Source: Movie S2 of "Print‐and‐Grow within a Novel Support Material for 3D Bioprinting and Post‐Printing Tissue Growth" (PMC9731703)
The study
The authors make a transparent granular support material from κ-Carrageenan microgels (CarGrow, particles about 21 µm on average), print cell-laden hydrogels into it, leave them there for days, and test how the printed tissues fare compared with constructs moved to liquid medium.

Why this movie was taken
It is part of the test of cardiac constructs. Human iPSC-derived cardiomyocytes expressing the calcium indicator GCaMP (green, brighter when intracellular calcium rises) were suspended in fibrin-based bioink at 8 million cells per mL, printed in a wave pattern, and live imaged within CarGrow after about 5 days. The file has a brightfield part (grey, at the start) and a GCaMP fluorescence part (green, at the end), described as real-time. No clock or scale bar is visible in the frames supplied. The text also cites this movie where isoproterenol (1 µM, an adrenaline analogue) is added; the movie's own caption does not mention the drug, so whether it is present here is unsure.

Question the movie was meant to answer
What movement and calcium activity, if any, do the printed cardiomyocytes show while still inside the support material?

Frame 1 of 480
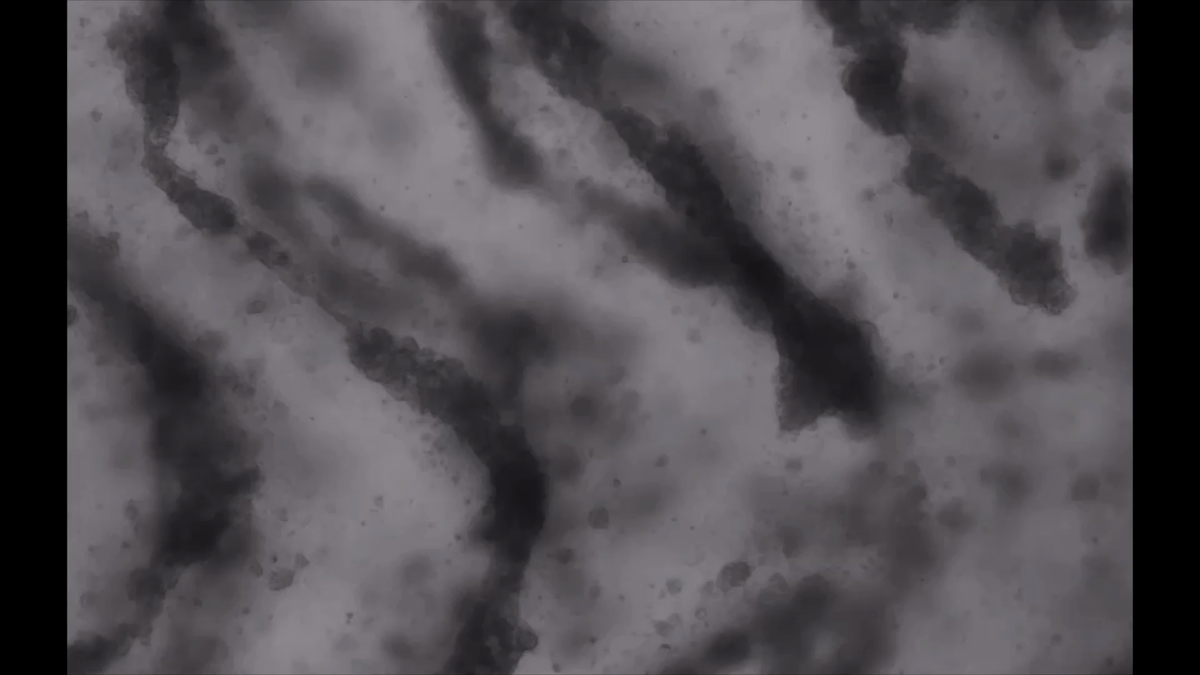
The printed iPSC-derived cardiomyocytes have gathered into dense, cable-like strands about five days after being printed as a suspension in fibrin bioink, still surrounded by the CarGrow microgels. In brightfield the strands look dark because packed cells scatter and absorb light. Their knobbly edges show rounded cells or small clusters at the surface, while single cells and little aggregates lie scattered between them. Some strands branch or join, others end bluntly, and several lie out of focus, so the tissue is three-dimensional. Cells pulling on fibrin and adhering to each other probably produced this compaction, though the printed path may also have set the strands' shared orientation.

In working cardiomyocytes, an action potential opens L-type calcium channels, the entering calcium triggers release from the sarcoplasmic reticulum, and calcium binding to troponin lets myosin pull on actin; SERCA and the sodium-calcium exchanger then clear the calcium. Immature iPSC-derived cells often fire spontaneously, and gap junctions can synchronise neighbours. The movie asks whether these strands move, and later whether GCaMP reports calcium transients, inside the support. One still frame shows tissue-like organisation, but cannot tell a resting strand from a contracting one, nor show whether the strands are electrically coupled.

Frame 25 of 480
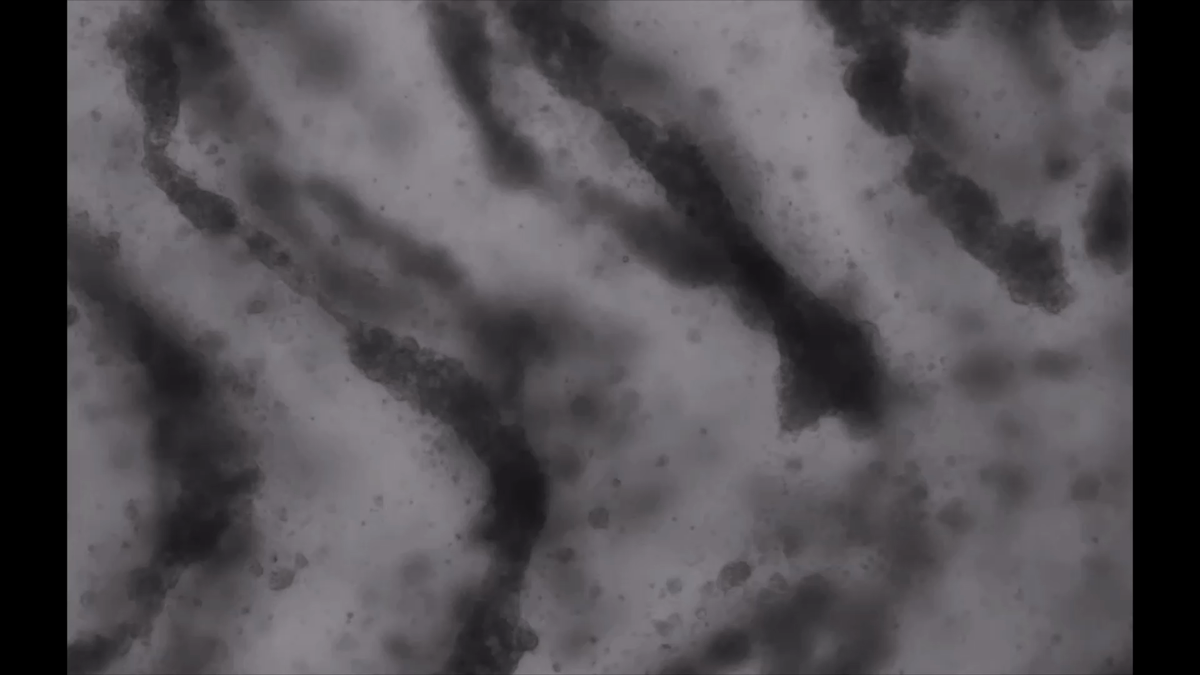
The free-ended cardiomyocyte strand contracts once and lets go, so the printed tissue is already beating inside the support. Its rounded mass and neck are pulled away from the free tip around frame 13; by frame 19 the tip has drawn in toward them while the mass recoils tipward, and by frame 25 the strand has nearly regained its shape. The travel is only a few percent of the strand's width. Loose particles and the thick and curved strands hold their places, so this is not drift of the field.

At a usual real-time rate the whole twitch lasts about half a second, which fits a rise in calcium, cross-bridge pulling, and calcium clearance, and is far too fast for remodelling. The mass leading and the tip following suggests that excitation begins in the mass and passes down through the neck, although a new image appears only every six frames, so the delay is coarse. The other strands may be between beats, in diastole with few cross-bridges cycling, or not firing at all. One beat in one strand says nothing about whether isoproterenol is present.

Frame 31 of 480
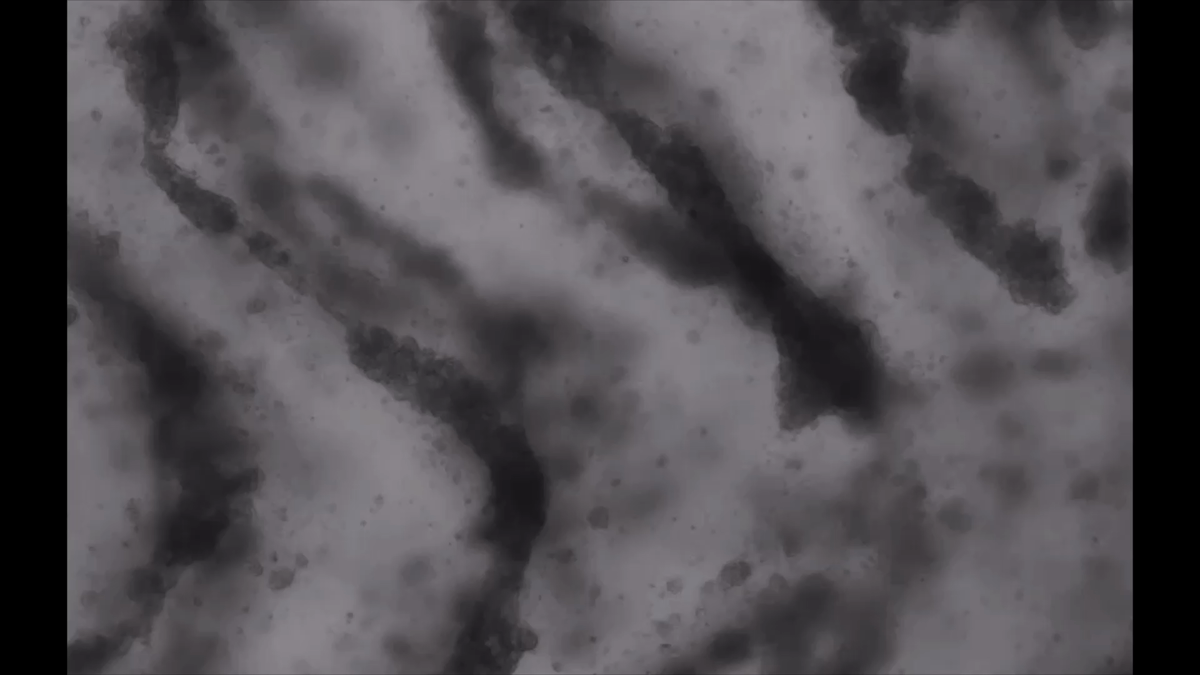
The thick, branched cardiomyocyte strand starts to contract, a second strand beating after the free-ended one. Its knobbly upper segment is pulled down the strand's own axis toward the junction with the side branch, while the blunt end begins to draw in from the other side, so the tissue between them shortens. Loose particles stay in place, so drift of the whole field is an unlikely cause. The shift is small, and a return to the starting shape would confirm a beat.

At a usual real-time rate, six frames last about a fifth of a second, which suits the upstroke of a twitch but is far too fast for remodelling or cell migration. Calcium has probably risen in these cells, letting myosin pull on actin, with cell-cell adhesions passing the force along the strand. The slender neighbouring strand that runs into the side branch moves the same way, probably towed by it. The free-ended strand, which has just finished its own beat, and the curved strand stay still, so these strands do not beat together. Fibrin and the surrounding microgels probably limit the shortening.

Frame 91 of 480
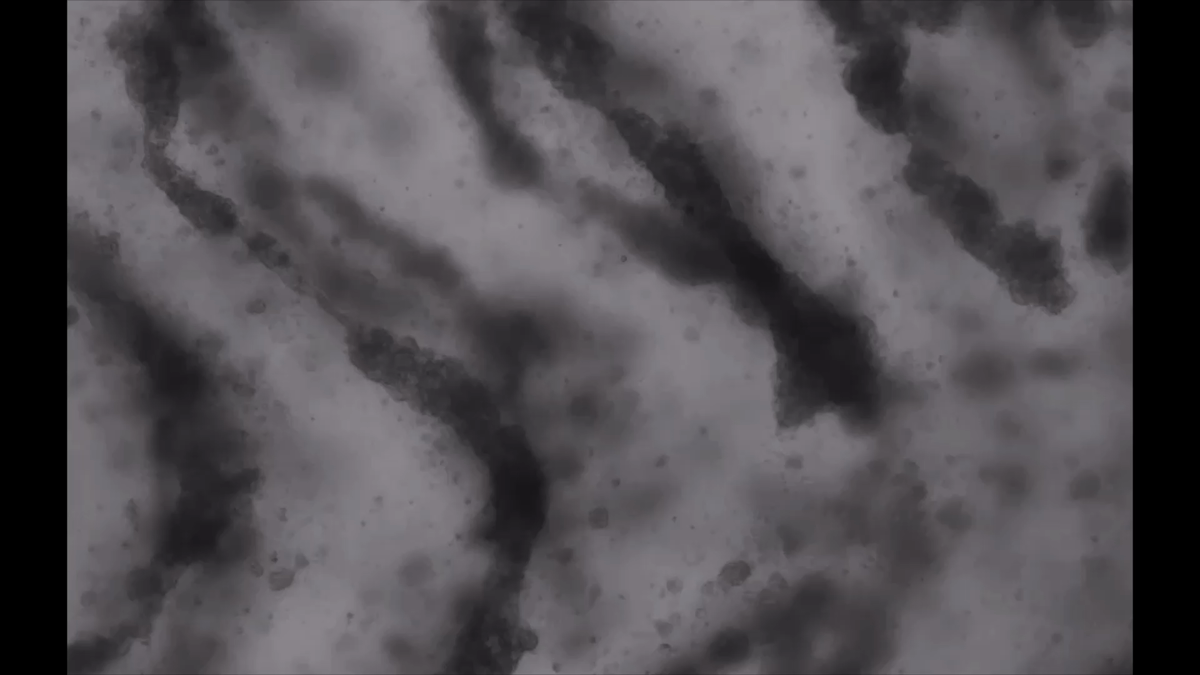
The cardiomyocyte strands are clearly beating, each in its own time. The thick branched strand completes the contraction it had begun: by frame 37 its blunt end has retracted toward the junction by about 4 to 5% of its own width, then slips halfway back within one image and settles by about frame 61. Its upper segment is first pulled toward the junction, then slides back the other way, as though the lower tissue shortens first and the upper cells follow. The curved strand twitches next, around frames 55 to 61, with the beaded strand shifting toward it at the end, while the thick strand is at rest. At frames 85 to 91 the thick strand contracts again in the same order, and the free-ended strand's rounded mass starts to pull too.

The thick strand's two beats are 54 frames apart, about 1.8 to 2.3 seconds at a usual real-time rate. Fast shortening and slower return fit cross-bridges loading elastic tissue, then SERCA and the sodium-calcium exchanger clearing calcium while stretched fibrin and microgels recoil. Loose particles hold their places. Separate timing argues against one pacemaker driving all the strands.

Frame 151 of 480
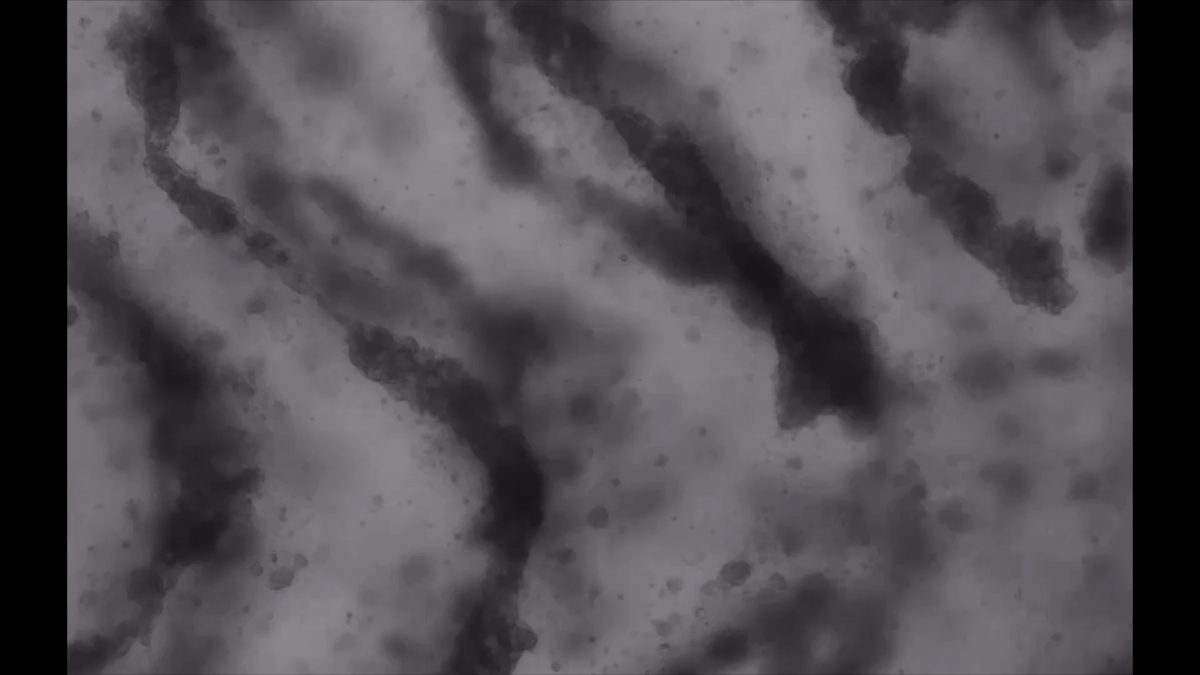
The strands go on beating out of step. The thick branched strand relaxes after frame 91, its blunt end sliding back outward quickly at first and reaching rest by about frame 121. While it relaxes, the free-ended strand contracts: its mass and neck pull around frames 91 to 97 and its tip follows at 97 to 103, the same order as in its first beat 84 frames earlier. After a pause the thick strand contracts a third time at frames 139 to 145, again with its upper segment tugged toward the junction before sliding back, and it is already recoiling at frame 151. The curved strand twitches at frame 145, and the beaded strand shifts most one image later.

The extended state is therefore diastole, and retraction of the blunt end is systole. During recoil, SERCA and the sodium-calcium exchanger are probably lowering cytosolic calcium so that cross-bridges detach, and stretched fibrin and microgels draw the strand out again. The thick strand keeps an even 54-frame interval, as expected of a regular local pacemaker, while the free-ended strand runs slower. The near overlap of the thick and curved strands was absent at the curved strand's earlier beat, so it may be chance.

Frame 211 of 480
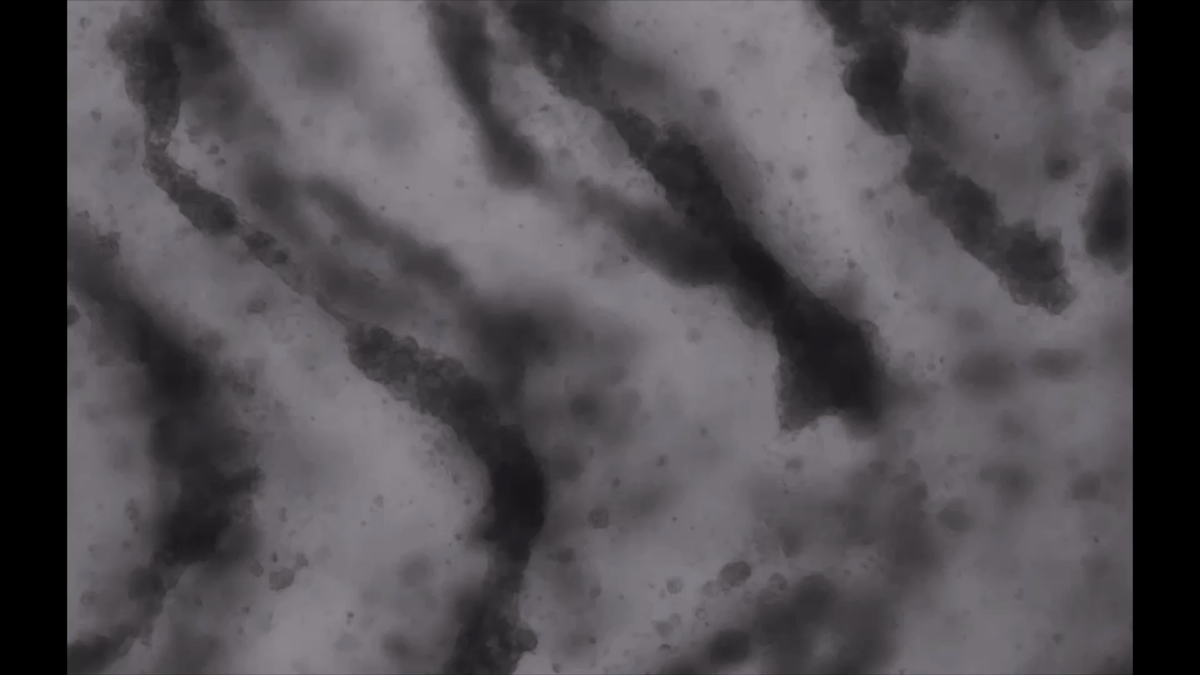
All the main strands beat again in this interval, still in turn. The thick branched strand first finishes relaxing. The free-ended strand then contracts, its mass at about frame 175 and its tip at 181 to 187, its third beat about 84 frames after the second. The thick strand follows at frames 193 to 199, when its blunt end retracts toward the junction and its upper segment is tugged down before sliding back. The curved strand twitches at frames 199 to 205, with the beaded strand shifting at 205. By frame 211 the tissue is close to rest, and loose particles have held their places.

The thick strand's beats have kept close to 54 frames apart, about 1.8 to 2.3 seconds at a usual real-time rate, so its pacemaking is regular. The free-ended strand is slower, at about 2.8 to 3.5 seconds, and the curved strand less even. Different intervals mean that no single pacemaker is driving all three, although mechanical or weak electrical influence between them remains possible. Between beats, SERCA and the sodium-calcium exchanger would keep cytosolic calcium low. Brightfield cannot show the calcium behind these twitches, and no drug response is evident.

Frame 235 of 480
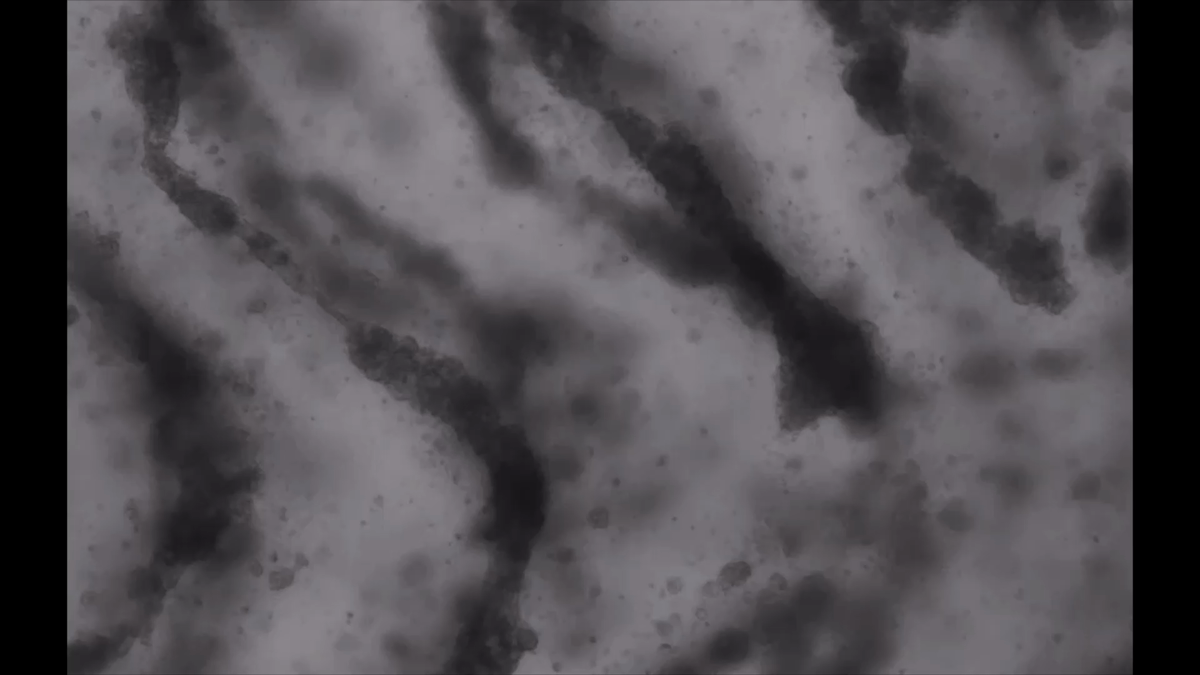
The cardiomyocyte strands are between beats. After the round of twitches that ended near frame 205, the thick strand's blunt end lies in its extended, diastolic position, and the beaded, curved and free-ended strands hold their shape with shifts no larger than those of loose particles. The curved strand has returned to where it was, so its last movement was a brief, reversible twitch and not a lasting change.

At a usual real-time rate this covers about a second, shorter than the pause expected from the beats seen so far: the thick strand has been contracting every 54 frames and the free-ended strand every 84, so neither is due yet. Quiet here therefore needs no loss of excitability. Calcium is probably low, with SERCA and the sodium-calcium exchanger keeping it there while pacemaker cells drift back toward threshold. Local calcium transients could still occur without moving tissue held by fibrin and microgels. The thin bridge shows that the beaded and curved clusters are physically linked, but not that gap junctions carry excitation across it; GCaMP imaging is needed for that.

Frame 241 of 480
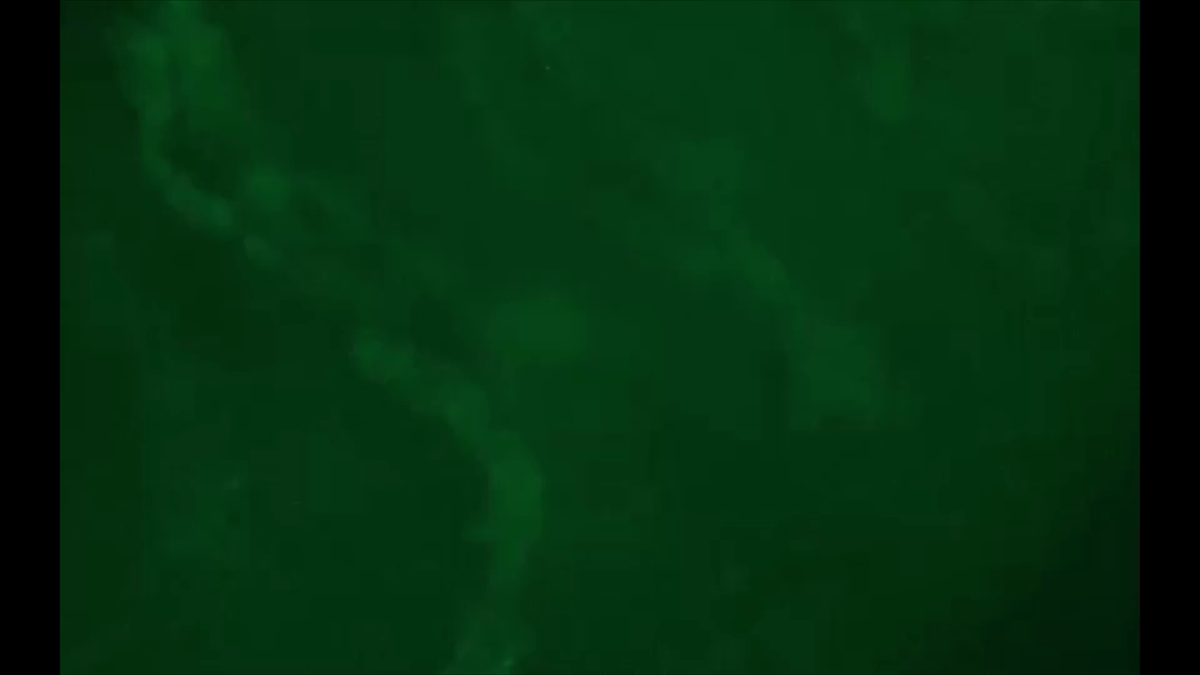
The movie now switches to GCaMP fluorescence, so the cardiomyocytes report calcium rather than shape; the change of scene is an edit, not a response. The glow follows the same strands seen in brightfield, which places the indicator in the printed cells. It is dim but clearest in the beaded strand, the tissue beside it and the curved strand. The thick branched strand glows only weakly, and the free-ended strand beyond it is barely visible.

GCaMP fluoresces weakly when little calcium is bound, so the thick and free-ended strands are probably near rest. The brighter curved and beaded strands may be partway through a calcium transient, with SERCA and the sodium-calcium exchanger yet to finish clearing it, or they may simply express more indicator or lie better in focus. The weak signal in the thick strand does not contradict its beating, since it spends most of its cycle relaxed. One fluorescence frame cannot show which cells are firing; only a rise above this level or a fall from it would reveal a transient.

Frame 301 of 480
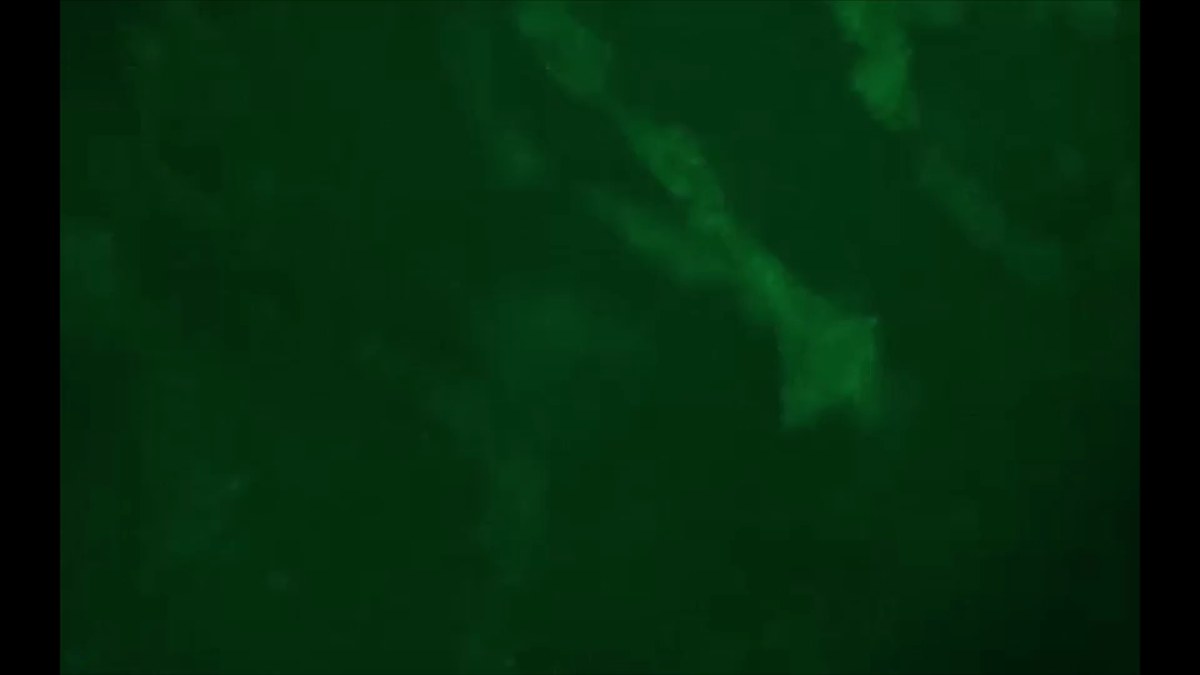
The printed cardiomyocytes are firing calcium transients, and separate strands fire at different moments. The curved and beaded strands fall from their first glow within one or two images, so that glow was a transient already under way. GCaMP then rises in the free-ended strand's rounded mass and, as this dims, in its neck and tip. A strand on the far side of the curved one lights around frames 253 to 259. The thick strand follows in sequence: its blunt end, junction and side branch light at frame 259, and its upper segment and the slender strand joined to the side branch at 265. The curved strand and the slender tissue beside it flash at 277, and the beaded strand at 283. All go dim; then the blunt end's outer corner glows alone at 295, and at 301 the thick strand and the free-ended mass are bright together.

Each rise probably reflects calcium entry and sarcoplasmic reticulum release, and each fall clearance by SERCA and the sodium-calcium exchanger. The blunt end lighting before the upper segment suggests a pacemaker near that end and conduction up the strand. It matches the brightfield order, in which the lower tissue shortened first. The free-ended strand also fired without the thick strand, so their present overlap may be chance. Whether isoproterenol is acting cannot be judged.

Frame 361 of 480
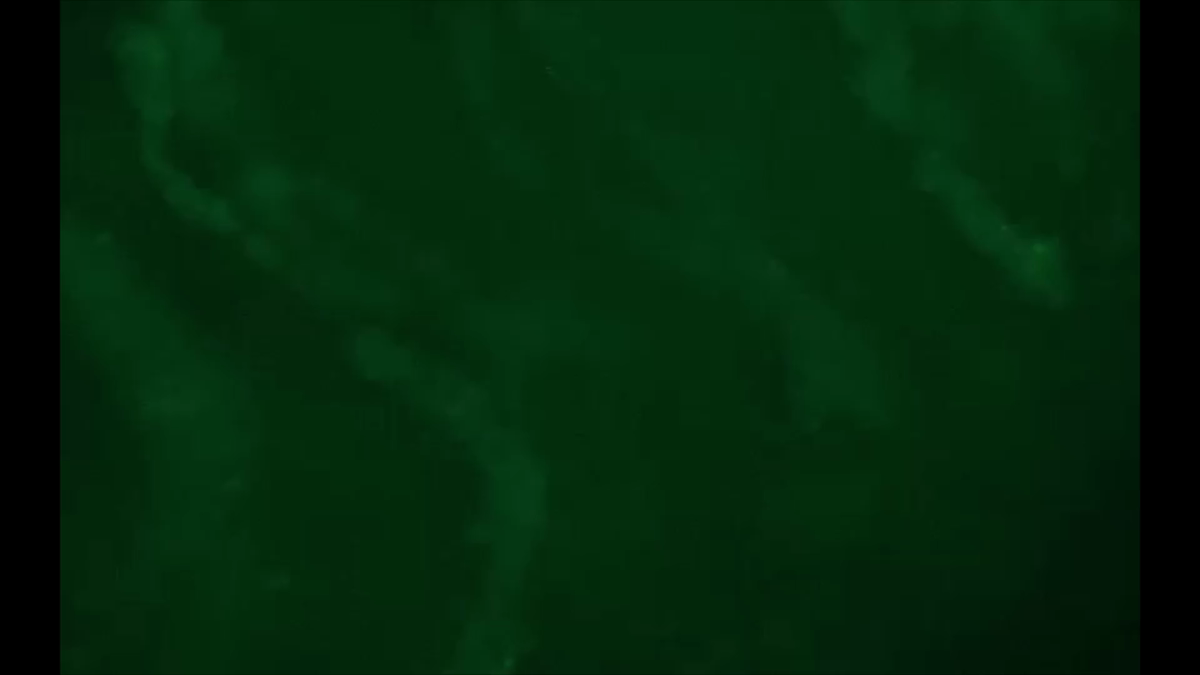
The cardiomyocytes keep firing calcium transients, and excitation travels within strands more readily than between them. In the free-ended strand, GCaMP is brightest first in the rounded mass and then, as that dims, in the neck and blunt tip, both at frames 301 to 307 and again at 355 to 361. This repeated order suits conduction down the narrow neck. The far-side strand lights from its upper part to its lower part at 307 to 313. The curved strand and the slender tissue beside it flash at 319, and the beaded strand one image later.

The thick strand then fires again: blunt end, junction and side branch at frame 337, followed at 343 by the upper segment and the slender strand joined to the side branch. The upper segment is late, not silent, so nothing here requires conduction block. The same start at the blunt end as before favours one stable pacemaker near it.

At frame 355 the curved strand and the free-ended mass fire together, although they did not in the previous rounds. By 361 the beaded strand, free tip and far-side strand glow and the curved strand is fading while the thick strand is dark, so tissue-wide synchrony is still absent. A drug effect cannot be judged.

